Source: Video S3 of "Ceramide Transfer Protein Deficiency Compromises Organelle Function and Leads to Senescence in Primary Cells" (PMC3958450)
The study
CERT carries the lipid ceramide from the endoplasmic reticulum to the Golgi complex. The authors culture primary mouse embryonic fibroblasts (MEFs) from CERT-deficient embryos (Cert gt/gt) and wild-type siblings (Cert +/+), grown in 3% oxygen, and compare their lipids, organelles and growth.

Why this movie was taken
It is the wild-type (Cert +/+) control of a pair; the companion movie shows Cert gt/gt cells. Live cells were stained with MitoTracker Red CMX, a mitochondrion-selective dye (red). Imaging was by confocal microscope with a 63x oil objective. The methods give 3-D stacks of 4-6 planes 1 µm apart, one stack about every 109 s for at least 16 min, at 0.09 µm per pixel as acquired. The file has a single panel and 14 frames, with no clock or scale bar; whether each frame is one time step, and whether the image was rescaled, is not stated.

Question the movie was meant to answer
What do the mitochondria of a control cell look like, and how, if at all, do their shape, length and position change over time?

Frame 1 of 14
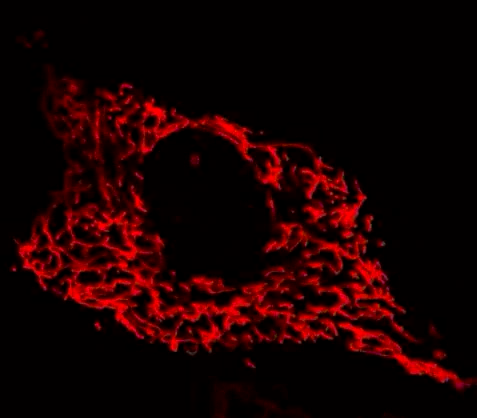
This wild-type fibroblast keeps its mitochondria as a largely tubular, apparently branched network wrapped around the nucleus, the oval region that excludes the dye. MitoTracker Red CMX is drawn into mitochondria by their inner-membrane potential and then binds covalently to protein thiols (PMC11083894), so the labelling suggests these organelles were energised when they took it up; the dimmer, blurred group toward one corner is probably out of focus rather than less energised.

In mammalian cells generally, mitofusins and OPA1 fuse mitochondria, DRP1 divides them, and motors carry them along microtubules; the balance sets tubule length and position. With CERT intact, ceramide should leave the ER for the Golgi, where it becomes sphingomyelin. Without CERT, ceramide could build up in the ER and mitochondria and disturb that balance, so this control shows the normal range of shape and movement over minutes.

At the start, thin tubules beside the nucleus curve, branch and enclose mesh-like loops, though crossings in a thick cell can pass for junctions. Short rods and clumps mix with longer tubules on every side of the nucleus, so even a normal cell mixes forms. Mitochondria squeeze into a narrow band along one nuclear edge and line up in a tapering extension, probably following microtubules. A few isolated dots lie at the periphery. One frame cannot reveal fusion, fission or transport.

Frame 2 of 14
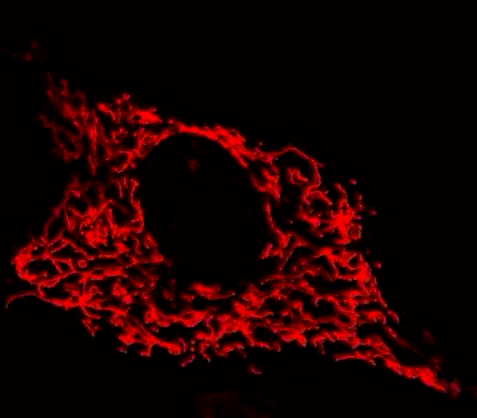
The cell remodels its mitochondrial network in place: individual tubules bend, shift and meet new neighbours, while the population stays gathered around the nucleus. If each frame is one stack, this took about 109 s, a plausible time for motor-driven movement and for some fusion and fission.

Beside the nucleus, a short rod now appears as a longer tubule running into the neighbouring clump. This could be fusion, or simply a tubule that slid, or moved into focus. Near the narrow perinuclear band, a gently curved tubule now bows into a wide arch, so these organelles are flexible and are probably pulled or pushed at points along their length. A thin tubule now projects beyond the opposite edge of the network, probably along a microtubule. In the tapering extension, the labelled strand ends nearer the cell body, with a spot beyond its tip; retraction, division or a focus change could explain that. There is no general fragmentation or loss of labelling.

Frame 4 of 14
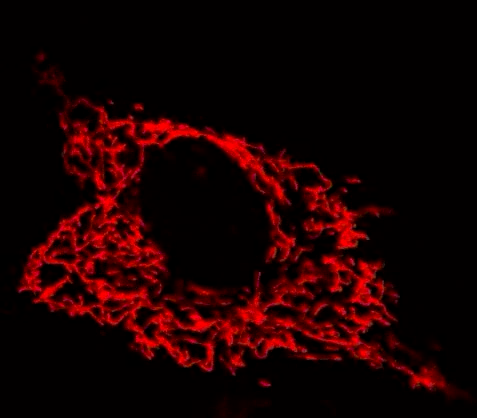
The fibroblast rearranges the tubules beside its nucleus until two parts of the network, first separated by a gap, meet at a compact knot. Short mitochondria populate the gap first; then strands from both sides converge on one point, with curved, mesh-like tubules above and below. Motors drawing tubules along shared microtubules could do this, and contact would give mitofusins and OPA1 a chance to fuse them. Overlap looks the same, though, so fusion is not shown.

Elsewhere, the thin tubule projecting past the network's edge persists at first, then is no longer seen, probably pulled back or out of focus. On the opposite side, a new thin projection appears and lengthens, while the wide arch flattens and shortens. The tapering extension still holds mitochondria but loses roughly 30% of its label over two intervals while the whole cell loses almost none, so dye bleaching cannot explain it; mitochondria are leaving the extension or leaving the focal plane there. In the last interval the nucleus and the whole network shift together by about 0.8 µm (if the pixel size is as acquired), so that part of the displacement is whole-cell movement or drift. The population remains tubular and perinuclear.

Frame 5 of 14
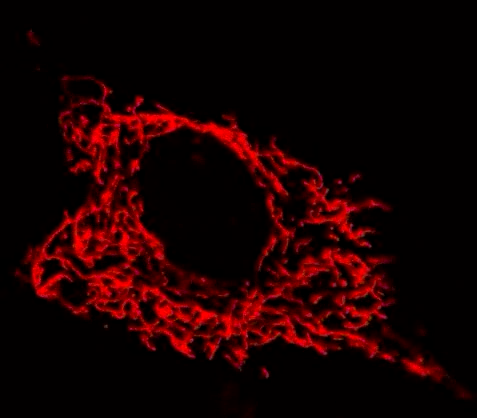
The fibroblast loosens the compact knot beside its nucleus within one interval, so the meeting there was at least partly temporary. The mitochondria at the knot now form a slanting strand, and tubules on the far side end in free tips across a small gap. The diagonal tubule that joined the two sides is no longer continuous. A brief contact that slid apart would explain this, as would DRP1-driven division or a shift in focus; the frames cannot separate them.

Nearby, mitochondria line up along the nuclear edge, and on the opposite side a tubule now follows the nucleus where there had been a break. At the corner of the network, a thin loop extends outward by more than the shared drift of nucleus and isolated spot, suggesting it is being pulled, probably by motors. The thin projection and the mitochondria in the tapering extension persist. Connections therefore change within minutes while the population stays tubular and perinuclear.

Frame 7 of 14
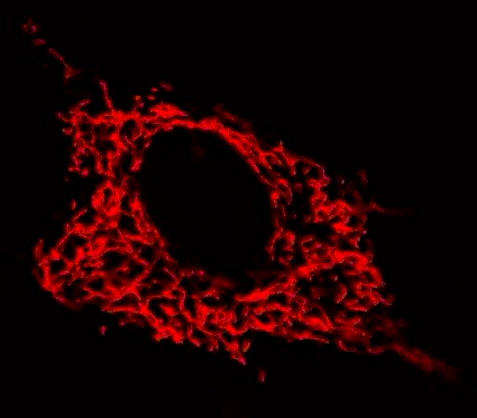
The fibroblast pulls mitochondria out into what is probably a slender process, and the thin loop at the network's corner comes apart in doing so. The loop first opens into a bent tubule with a faint strand pointing outward. By the current frame a short stub stays joined to the network, while beyond a gap of about 2 µm (if the pixel size is as acquired) a thin strand and small pieces line up toward the mitochondrial spot farther out in that process. This supports the earlier guess of motor pulling along microtubules. In other cultured cells, thin tubules drawn out under tension can be cut off with the help of DRP1, or can retract instead (PMC10998583). The gap fits such a division, but a thin link or one out of focus could also leave it.

Beside the nucleus, the slanting strand gives way to a compact ring, with an open mesh of tubules below it, so the narrow neck between the two network parts keeps being rebuilt. Across the nucleus, the tubule along its edge becomes short curls. The tapering extension loses about a third of its label over two intervals and blurs, so its mitochondria are leaving it, leaving focus, or both. Local breaks have not become general fragmentation.

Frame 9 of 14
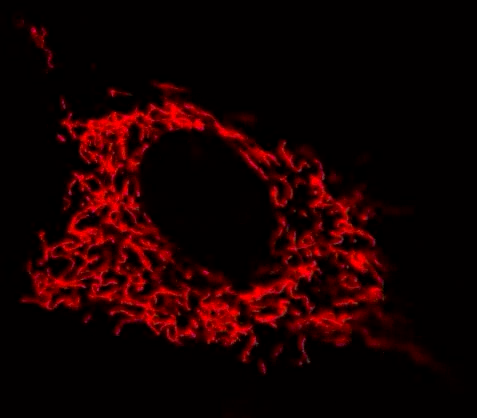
The fibroblast moves a mitochondrion outward along the slender process, apart from the main network. The thin strand becomes a straighter, longer rod, then a wavy tubule lying farther out and meeting or overlapping the distal pieces, while the gap behind it about doubles, to some 4 µm if the pixel size is as acquired, and the stub is no longer seen projecting. This makes a hidden thin link less likely and supports separation followed by transport, probably by kinesin on microtubules; the waviness may mean that tension has relaxed. The division itself was not resolved.

Beside the nucleus, the ring at the neck gives way to a broader bundle, then to tubules radiating from a crowded centre. Below it, many closed loops open into separate-looking tubules with free ends. Fewer fusions, more divisions or simple sliding could do this, as could a changed focal plane. Short tubules now also extend outward from the network's margin near the isolated spot below it.

Across the nucleus the population thins: the tapering extension loses nearly half its remaining label and that half of the cell about a tenth, while the half bearing the slender process dims not at all. The cell may be shifting mitochondria toward that side, though the fading region also blurs, so part of it is probably leaving focus. The cell shows no general fragmentation.

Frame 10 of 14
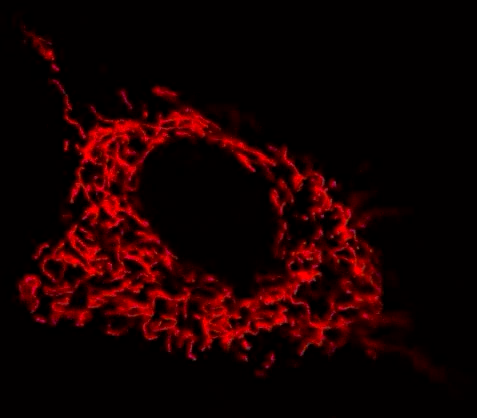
The fibroblast re-extends mitochondria into the slender process almost at once. A long, thin, wavy tubule now runs from the network's corner to just short of the distal group, across what had been a wide gap holding only small pieces. Motors could have drawn it out along the same microtubules, or those pieces could have fused with a tubule from the network. A strand returning into focus is also possible, so the earlier case for complete separation is weaker. A small gap remains, so the two groups have not visibly rejoined. A second thin tubule projects nearby.

Beside the nucleus, tubules now bridge the outer side of the neck around the persistent crowded centre, while the wide loop below it is no longer recognisable. At the network's far corner, a pointed tip is replaced by a compact, ring-like mitochondrion that looks detached, perhaps by recoil or division. The cell thus seems to extend and break up tubules at different sites simultaneously, without general fragmentation.

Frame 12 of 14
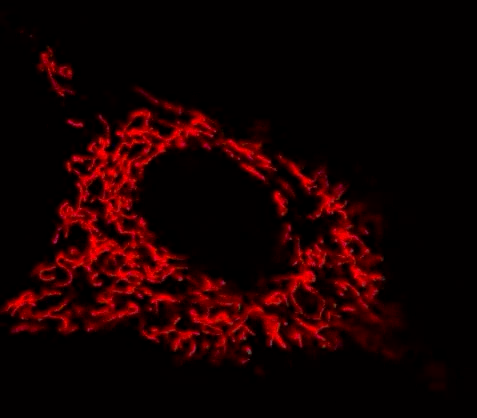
The fibroblast gathers mitochondria in the outer part of its slender process while sending other tubules outward at the network's far corner. At the far corner, the compact ring that looked detached first opens into an arc against neighbouring tubules, then gives way to elongated mitochondria that point outward and reach the limit of the field, so any recoil was brief and lasting detachment now looks unlikely. Motors probably extend them along microtubules, perhaps into an advancing cell edge, which is unlabelled.

In the slender process, the long wavy tubule is gone within one interval, leaving a short piece across a reopened gap of about 3 µm (if the pixel size is as acquired). The process has not been cleared, though: the distal group grows, becomes branched with a small ring, and ends up nearly twice as large as the group and tubule together had looked, while its centre lies nearer the nucleus by more than the shared drift. The tubule has probably drawn back into, or fused with, the distal group, with inward dynein-driven transport as another possibility; mitochondria rising into focus could add to the gain.

Beside the nucleus, the crowded centre at the neck spreads into an open lattice, and below it a hairpin loop becomes a sinuous tubule. The nuclear profile slowly turns or reshapes, its long axis swinging by a few degrees per interval. Mitochondria at the neck stay largely tubular, without general fragmentation.

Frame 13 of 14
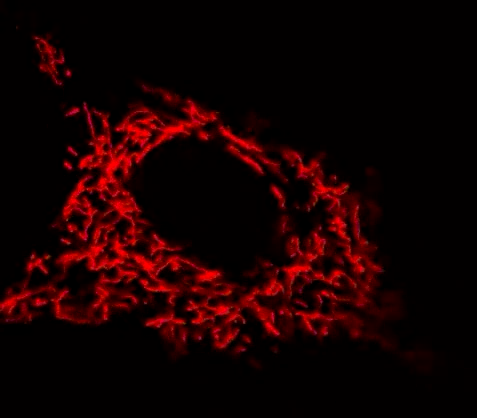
The fibroblast draws the open lattice at the neck back into aligned strands, showing that the spreading was brief. Mitochondria beside the nucleus now converge on a dense bundle, while others follow the cell's outer margin as a smooth arc, probably because they share microtubule tracks. Below the neck, the hairpin and sinuous tubule are no longer recognisable; straighter strands and an angular, bracket-shaped tubule now border a more open area. Pulling on flexible tubules could do this, as could exchange with tubules from another focal plane. At the far corner, more mitochondria now run out to and past the limit of the field, so the outward shift there continues.

At the base of the slender process, a new straight, thin tubule projects outward beside the short piece, so mitochondria are entering the gap again. The distal group keeps its size and moves mostly with the cell, so its inward shift does not continue; a dot replaces its small ring, by collapse, division or focus. Short pieces now lie free beside the neck and more of the lobe below it looks separate, with hardly any closed loops; division, weaker fusion or a thinner focal slice could explain this. The cell still keeps a largely tubular, perinuclear network.

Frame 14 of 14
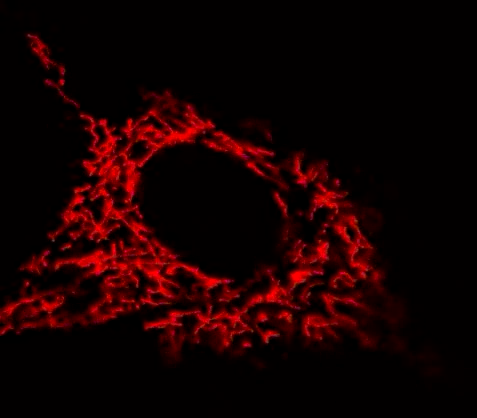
The fibroblast lines up mitochondria toward its far corner and bridges most of the gap in its slender process. At the far corner they form long, nearly parallel strands along the cell's lower margin that continue beyond the field, better aligned than in earlier frames; shared microtubules in a lengthening extension would do this. In the process, a thin, beaded tubule now extends from the distal group toward the nucleus, while a wavy one at the network's corner replaces the straight projection and short piece. Motors probably drew these tubules along shared microtubules, and fusion with the short pieces could have lengthened them. A gap of about 0.5 µm (if the pixel size is as acquired) remains, so rejoining is not shown, and a focus change could also contribute.

At the neck, the smooth outer arc breaks into irregular, branched-looking tubules and the free pieces beside it are no longer distinct, so they may have rejoined, moved or left focus. Mitochondria now line the nuclear edge there, and the bracket-shaped tubule below is gone.

Over the movie, this control cell keeps a tubular, perinuclear population and remodels it reversibly in detail, but also shifts it steadily. The centre of the labelled population moves about 3 µm relative to the nucleus, toward the far corner and slender process, as the tapering extension opposite nearly vanishes. Tubule segments between junctions do not get shorter. Separate pieces do become more numerous late, in the far-corner lobe and on the fading side, so looser connection there is possible. Fusion and division may be roughly balanced, but neither was directly resolved.

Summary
The wild-type fibroblast holds its mitochondria around the nucleus while continually rearranging individual tubules and slowly shifting the whole population to one side. Motors, microtubules and the fusion and division machinery probably do this work, though none is labelled. If each frame is one 109 s stack, the movie spans about 24 min; micrometres assume the pixel size is as acquired. At 0 min curved, mesh-like tubules mix with short rods and clumps on every side of the nucleus. By about 5 min (frame 4), two parts of the network meet at a knot, which loosens by the next frame. Between about 11 and 15 min (frames 7–9), mitochondria separate visibly from the network and move along a slender process. A long tubule spans most of the gap at 16 min and then disappears, while the distal group nearly doubles by 20 min (frame 12); by 24 min (frame 14) a new tubule again spans most of the gap. From the start the tapering extension loses label, about 85% in all against 13% for the whole image, while mitochondria reach out of the field at the far corner from frame 12. The centre of the population moves about 3 µm relative to the nucleus, and the long axis of the nuclear profile turns by roughly 20°. The dye binds proteins covalently and stays after potential is lost (PMC11083894), so its retention does not report membrane potential over time.

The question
In this control cell, mitochondria are mostly tubular, with apparent branches and loops, mixed with short rods, clumps and isolated pieces (frames 1 and 14). Their shapes and positions change between all frames. Tubule segments between apparent junctions average about 1 µm throughout, so they do not shorten progressively. Connection is less steady: closed loops become rarer late, and separate pieces become more numerous in the far-corner lobe and on the fading side. On the fading side, dimming and blur explain part of this; in the far-corner lobe brightness does not fall, so division, fewer fusions or a change of focal slice remain open. The movie answers clearly for general shape and movement, but only partly for length, fusion and division, because focus changes and intervals of nearly two minutes hide individual events. One control cell cannot show what CERT loss changes; that needs matched Cert gt/gt cells.

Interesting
1. Mitochondria repeatedly enter one slender process and accumulate there, ending in a thin, beaded tubule (frames 7–14). This could be a shared microtubule track, with beading from tension or constriction. In other cells, tubules under tension can be cut off with the help of DRP1 or retract (PMC10998583), and both outcomes fit here. I am fairly confident of the repeated occupancy and growth, but not their cause. Fast volumetric imaging with tubulin and DRP1 labels, with or without motor inhibition, would test this.

2. The population shifts steadily away from the tapering extension and toward the far corner and slender process (frames 1–14). The half of the cell that fades loses about 30% of its label, but the other half gains only about 7%, so transfer alone does not explain it; bleaching and loss of focus must contribute. The cell may be shifting its polarity. Confidence is moderate for the shift and low for its cause. A membrane marker with deeper stacks would distinguish these.

3. The nuclear profile's long axis turns by roughly 20° while the surrounding mitochondria do not turn with it as a ring. The nucleus may be rotating, or being reshaped as the cell reorients. I am fairly confident of the turn in this optical view, but not that it is rotation, because a shifting focal plane could change the outline. A DNA label with landmarks inside the nucleus, imaged in deeper stacks, would tell these apart.

